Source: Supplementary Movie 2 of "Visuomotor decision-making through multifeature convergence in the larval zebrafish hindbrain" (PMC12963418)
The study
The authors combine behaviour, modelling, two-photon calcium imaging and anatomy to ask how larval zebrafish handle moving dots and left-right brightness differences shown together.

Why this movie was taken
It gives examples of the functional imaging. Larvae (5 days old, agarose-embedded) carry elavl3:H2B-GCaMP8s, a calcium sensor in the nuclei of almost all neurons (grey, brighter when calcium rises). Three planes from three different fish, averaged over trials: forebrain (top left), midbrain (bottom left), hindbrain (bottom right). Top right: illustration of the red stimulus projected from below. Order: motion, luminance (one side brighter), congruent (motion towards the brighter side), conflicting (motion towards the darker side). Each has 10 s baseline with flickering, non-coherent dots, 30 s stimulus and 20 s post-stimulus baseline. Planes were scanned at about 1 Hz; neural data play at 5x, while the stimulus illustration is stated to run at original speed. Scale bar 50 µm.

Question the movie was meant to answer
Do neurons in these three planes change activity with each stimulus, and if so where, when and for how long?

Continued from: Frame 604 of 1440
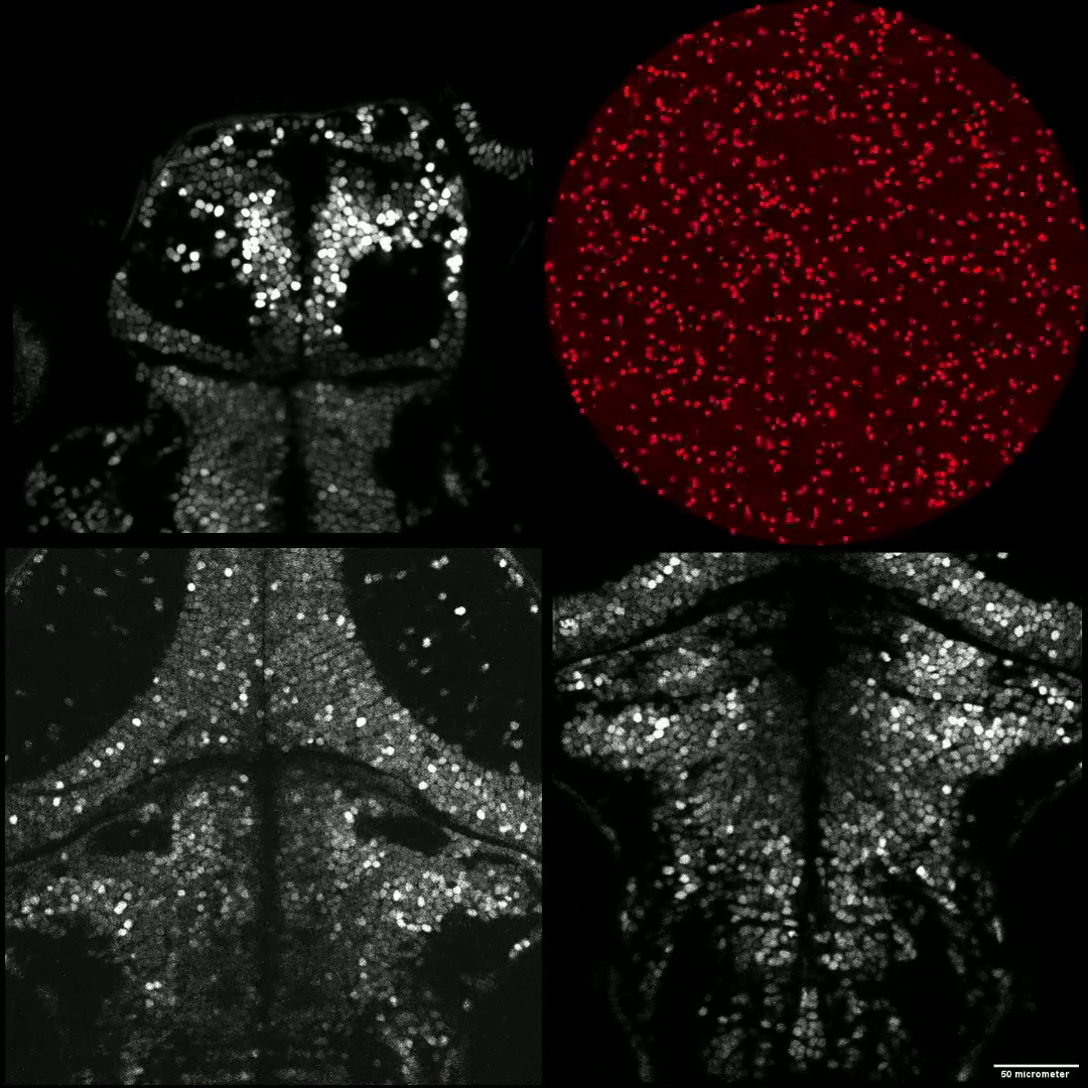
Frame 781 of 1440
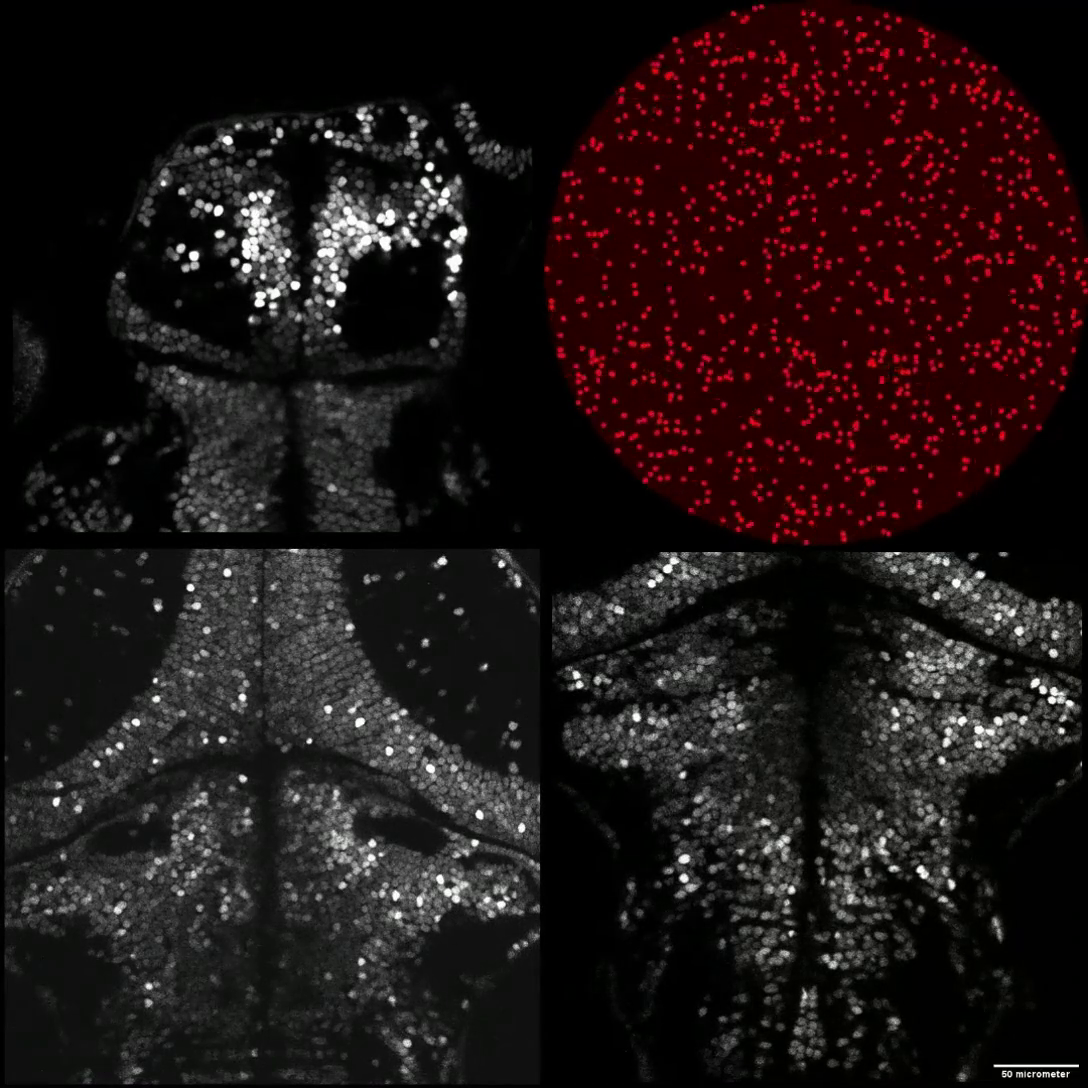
The return to even light excites the tectum again in the hindbrain-plane fish, this time on both sides. Its tectal nuclei brighten about 2 to 3 s after offset, almost equally on the side opposite the formerly bright half and on the other, then fade over roughly 10 s. One side therefore probably responds to dimming and the other to brightening, so cells signalling light change in either direction fit better than ON input alone. The midbrain-plane fish does not show this caudally: its raised tectum only decays slowly, while rostral periventricular nuclei on that side brighten. Diencephalic nuclei also rise modestly at offset.

The lateral hindbrain nuclei in the midbrain plane fade over the first 10 s or so, then brighten abruptly on both sides about 15 s after offset, with no cue to explain it. This repeats their late rise during the stimulus and again argues against simple tracking of a brightness difference.

By the stated timing, the interval then crosses into the congruent block's baseline, where an abrupt whole-plane change marks a separate trial average. Nuclei beside the hindbrain neuropil dim on both sides through this baseline, but those on one side stay brighter up to the cue, an imbalance already present late in the previous block. No directional cue has acted yet, so it is probably carry-over from earlier trials or ongoing bias. Telencephalic nuclei remain essentially unchanged.

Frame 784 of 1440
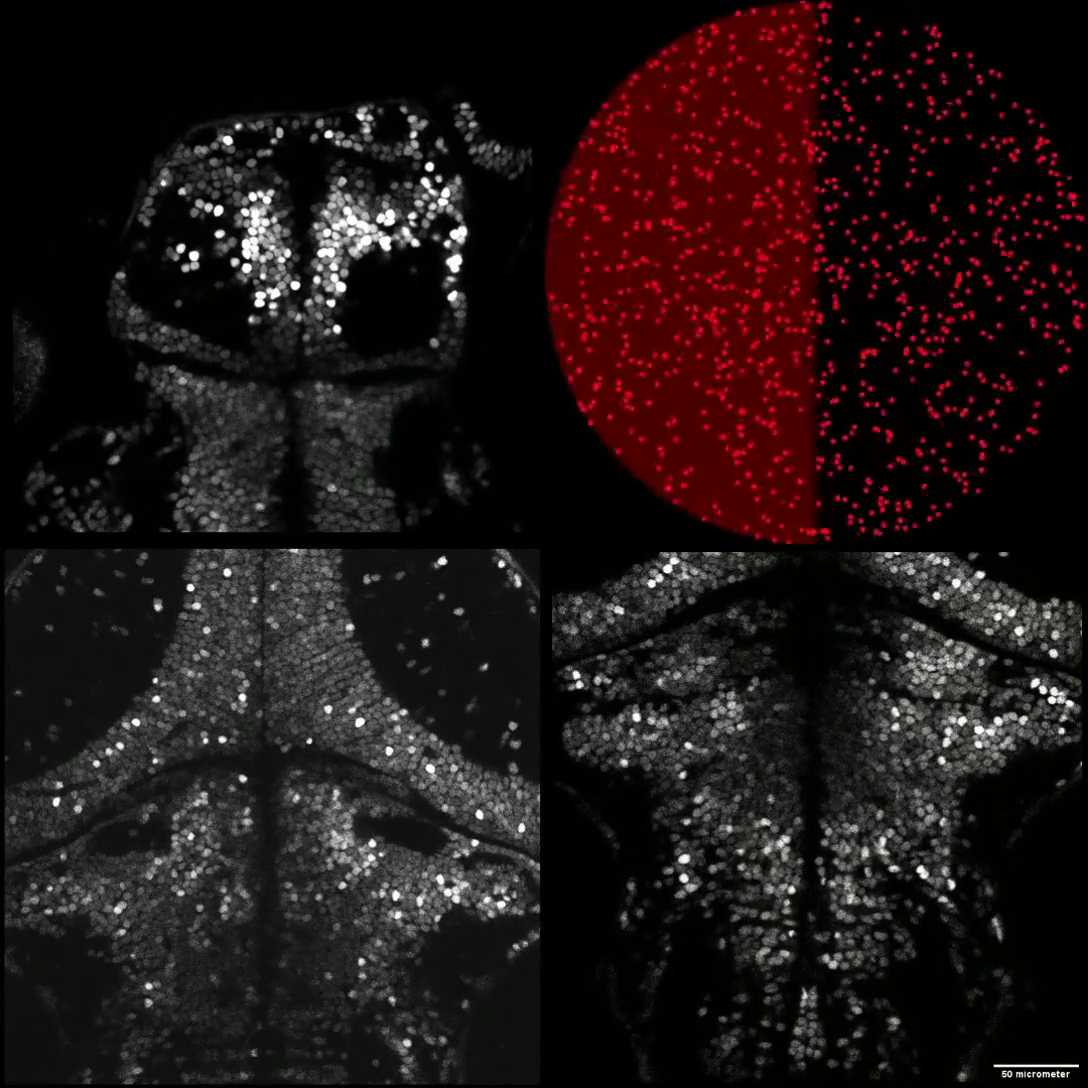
The congruent cue has just begun, but none of the three brains visibly responds yet. One half of the arena is now brighter and the other dark. By the stated design the dots also start drifting towards the bright half, though these stills cannot show that. The retinas should now be sending brightness and motion signals together, both favouring a turn to the same side.

Telencephalic, tectal, cerebellar-region and medullary nuclei look unchanged, as expected within about half a second, less than one scan. The anterior hindbrain keeps its pre-cue imbalance: the brighter neuropil-bordering cluster lies opposite the bright half, if brain and stimulus share orientation. That asymmetry is therefore not a response to the cue, and only change beyond it should count. If the pathways combine, the slow medial build-up seen with motion should appear alongside the crossed tectal response seen with luminance; cells pooling both cues might respond more strongly than to either alone.

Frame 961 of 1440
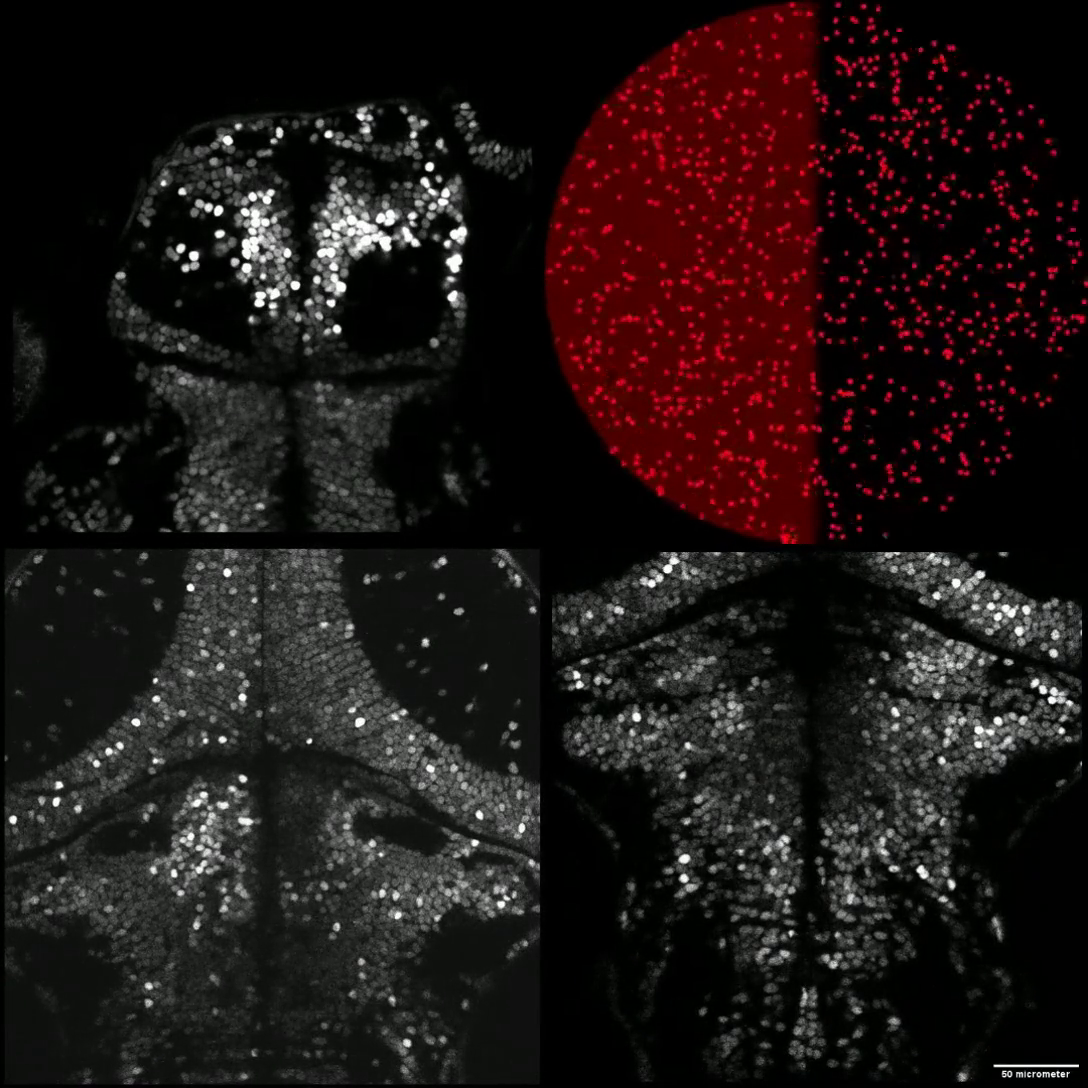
The congruent cue overturns the anterior hindbrain's pre-cue imbalance. The dots now drift towards the bright half. In the midbrain plane, the medial group on that same side (if brain and stimulus share orientation) begins to rise within 5 s, reaches half its rise in about 6 to 7 s and stays high to stimulus end. The previously brighter nuclei beside the opposite neuropil dim from the start, so this is a real response rather than carry-over. The build-up resembles motion alone, and the opposing dimming again fits mutual inhibition, though loss of earlier drive or slow nuclear calcium clearance could contribute.

Adding a brightness cue that agrees does not make this group more active. Its plateau is about a fifth below that with motion alone, so simple summation gains no support in this plane, although unequal starting levels and few averaged trials could lower it.

The caudal tectum opposite the bright half brightens by about 4 s, then fades to baseline over roughly 20 s, in both the midbrain- and hindbrain-plane fish. It repeats the early crossed luminance response but keeps less of its sustained part. Lateral hindbrain nuclei end slightly dimmer, and cerebellar-region, medullary and lateral rostral nuclei do not repeat their luminance surge. The same bright side with no surge suggests that movement or state, rather than light alone, produced it earlier. Telencephalic nuclei are unchanged.

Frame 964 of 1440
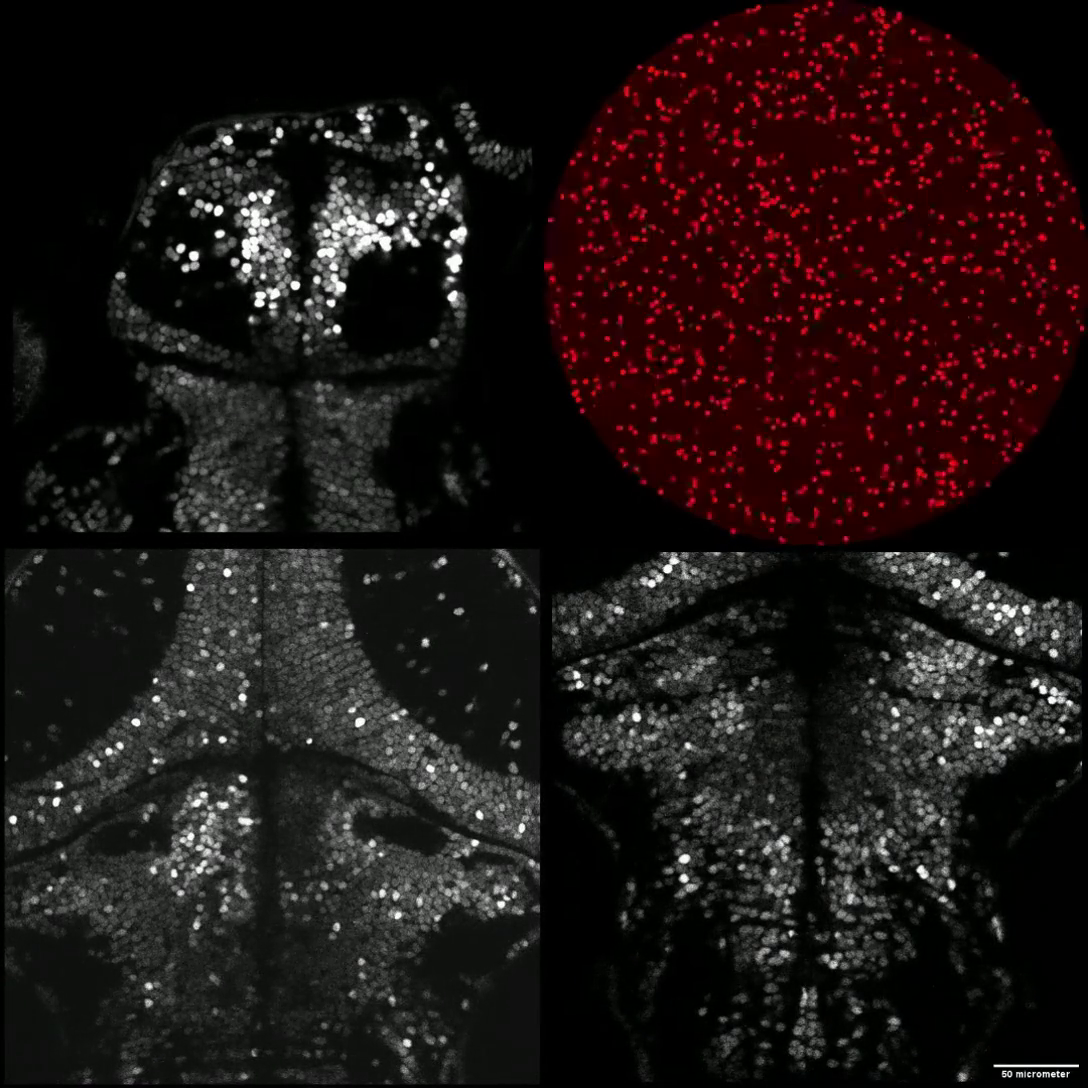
The congruent cue has just ended, but the anterior hindbrain still holds the one-sided state it built. The arena is evenly lit again, and by the stated design the dots have lost their coherent drift, so brightness and motion evidence should stop together. In the midbrain plane, the medial group on the formerly bright side stays as bright as at stimulus end and its partner stays dim. Tectal, cerebellar-region, medullary and telencephalic nuclei also look unchanged.

Only about half a second has passed, less than one scan, so this cannot tell persistent firing from slow nuclear calcium clearance. The coming seconds are the test. If the same process as after motion alone is at work, the active group should dim over about 5 to 15 s while the cluster beside the opposite neuropil climbs above its pre-cue level. A slower decay, or a return that stops at the pre-cue level, would suggest that the added luminance cue alters how the circuit resets, although the unequal starting levels complicate that comparison. The tectum should respond too, if it signals the light swap as it did after luminance alone.

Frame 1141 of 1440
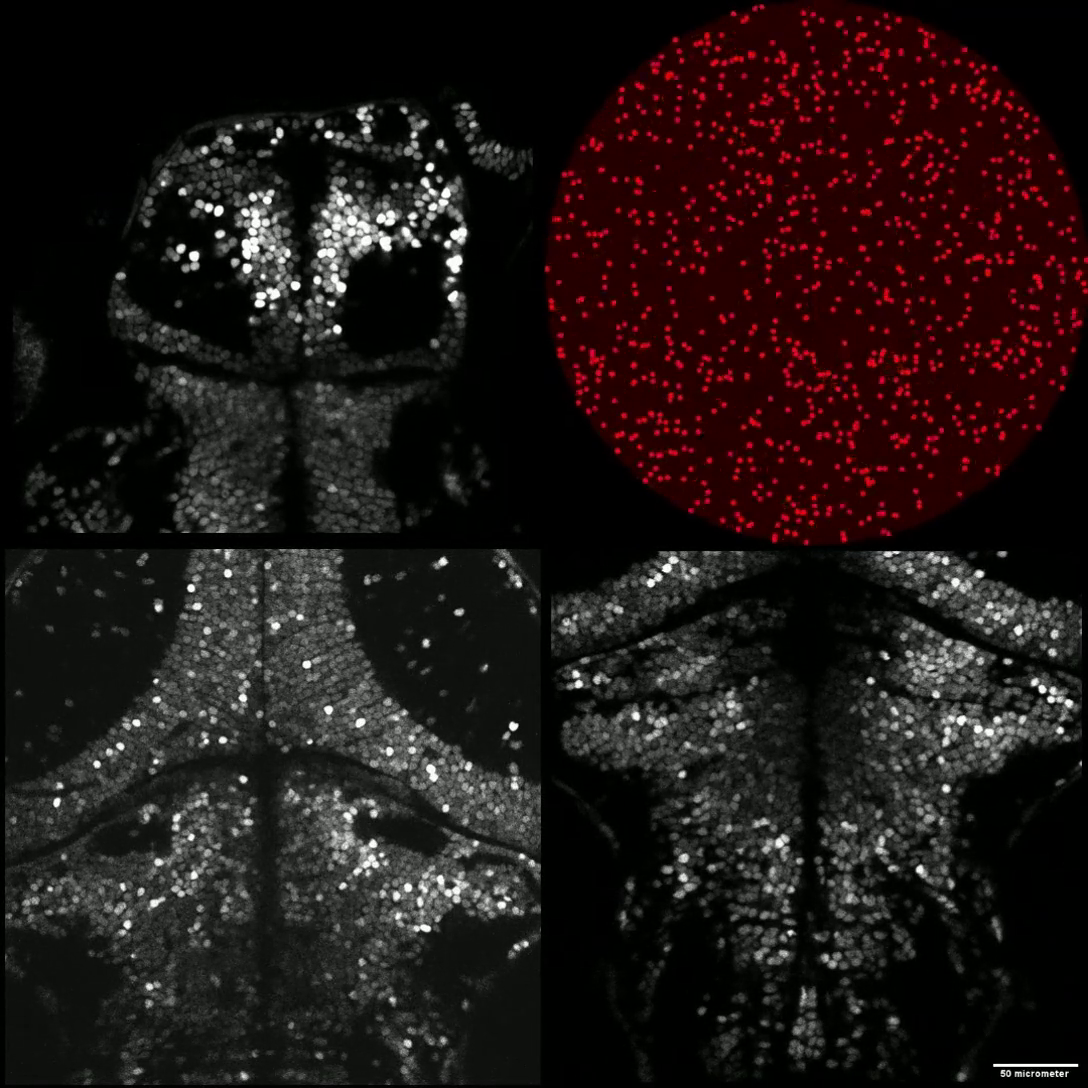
The anterior hindbrain drops the one-sided state built by the congruent cue and returns to its pre-cue imbalance. In the midbrain plane, the active medial group is half-way down about 8 s after offset, by the stated timing, and at baseline by 15 s. Medial nuclei on the opposite side recover over the same time, and those beside the neuropil regain about the level they had before the cue without clearly exceeding it. Release from inhibition fits, but the clear overshoot seen after motion alone is not repeated, so this is recovery rather than rebound. Lateral nuclei, dim at stimulus end, brighten on both sides about 8 to 10 s after offset, back to their pre-cue level.

The return to even light also drives the tectum. In the hindbrain-plane fish, tectal nuclei on both sides brighten within about 3 s and fade over 10 to 15 s, as after luminance alone, and in the midbrain plane rostral periventricular nuclei on one side rise at the same time. Diencephalic nuclei rise modestly. Medullary nuclei change little and the telencephalon is unchanged.

The interval then crosses into the conflicting block's separate average, where brighter neuropil-bordering and lateral nuclei on one side are already present before any cue, and the lateral ones begin to rise on both sides in its last 2 s. The arena is still even, so the conflicting cue starts from this biased, drifting baseline.

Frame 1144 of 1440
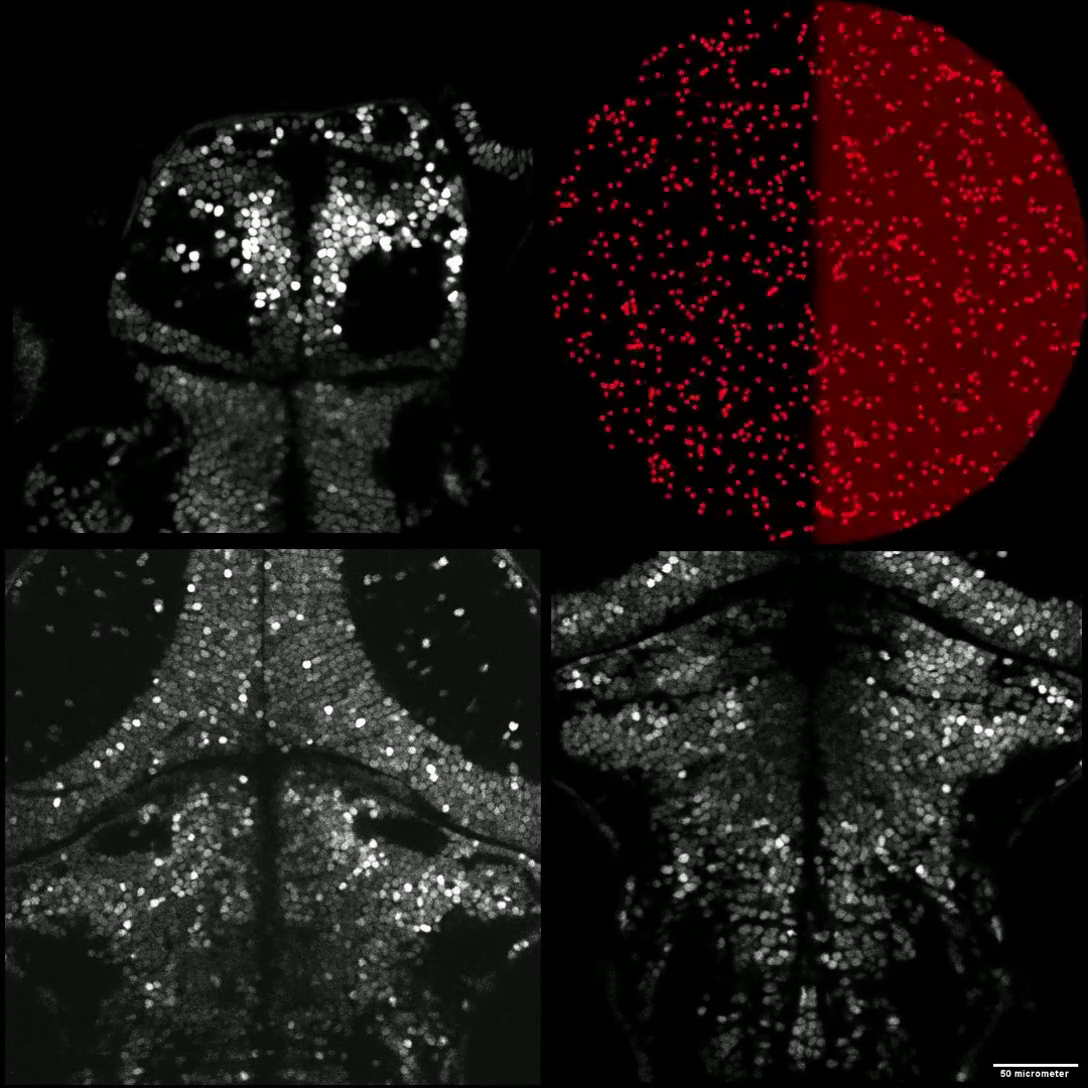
The conflicting cue has just begun, setting brightness against motion, but none of the three brains visibly responds yet. The bright half now lies on the side that was dark in the congruent block. By the stated design the dots therefore drift toward the opposite, dark half, though these stills cannot show it.

Telencephalic, tectal, anterior hindbrain, cerebellar-region and medullary nuclei look unchanged, as expected within about half a second, less than one scan. The anterior hindbrain keeps its pre-cue imbalance, with the brighter neuropil-bordering and lateral nuclei on the same side as the bright half, if brain and stimulus share orientation. That match is not a response to light.

The swap separates the two pathways. If motion governs the medial cells, the group on the dark side should build up and its partner fade; opposing luminance input could weaken or delay this. If light drives the crossed tectal response, the stronger tectum should now be the one on the dark side.

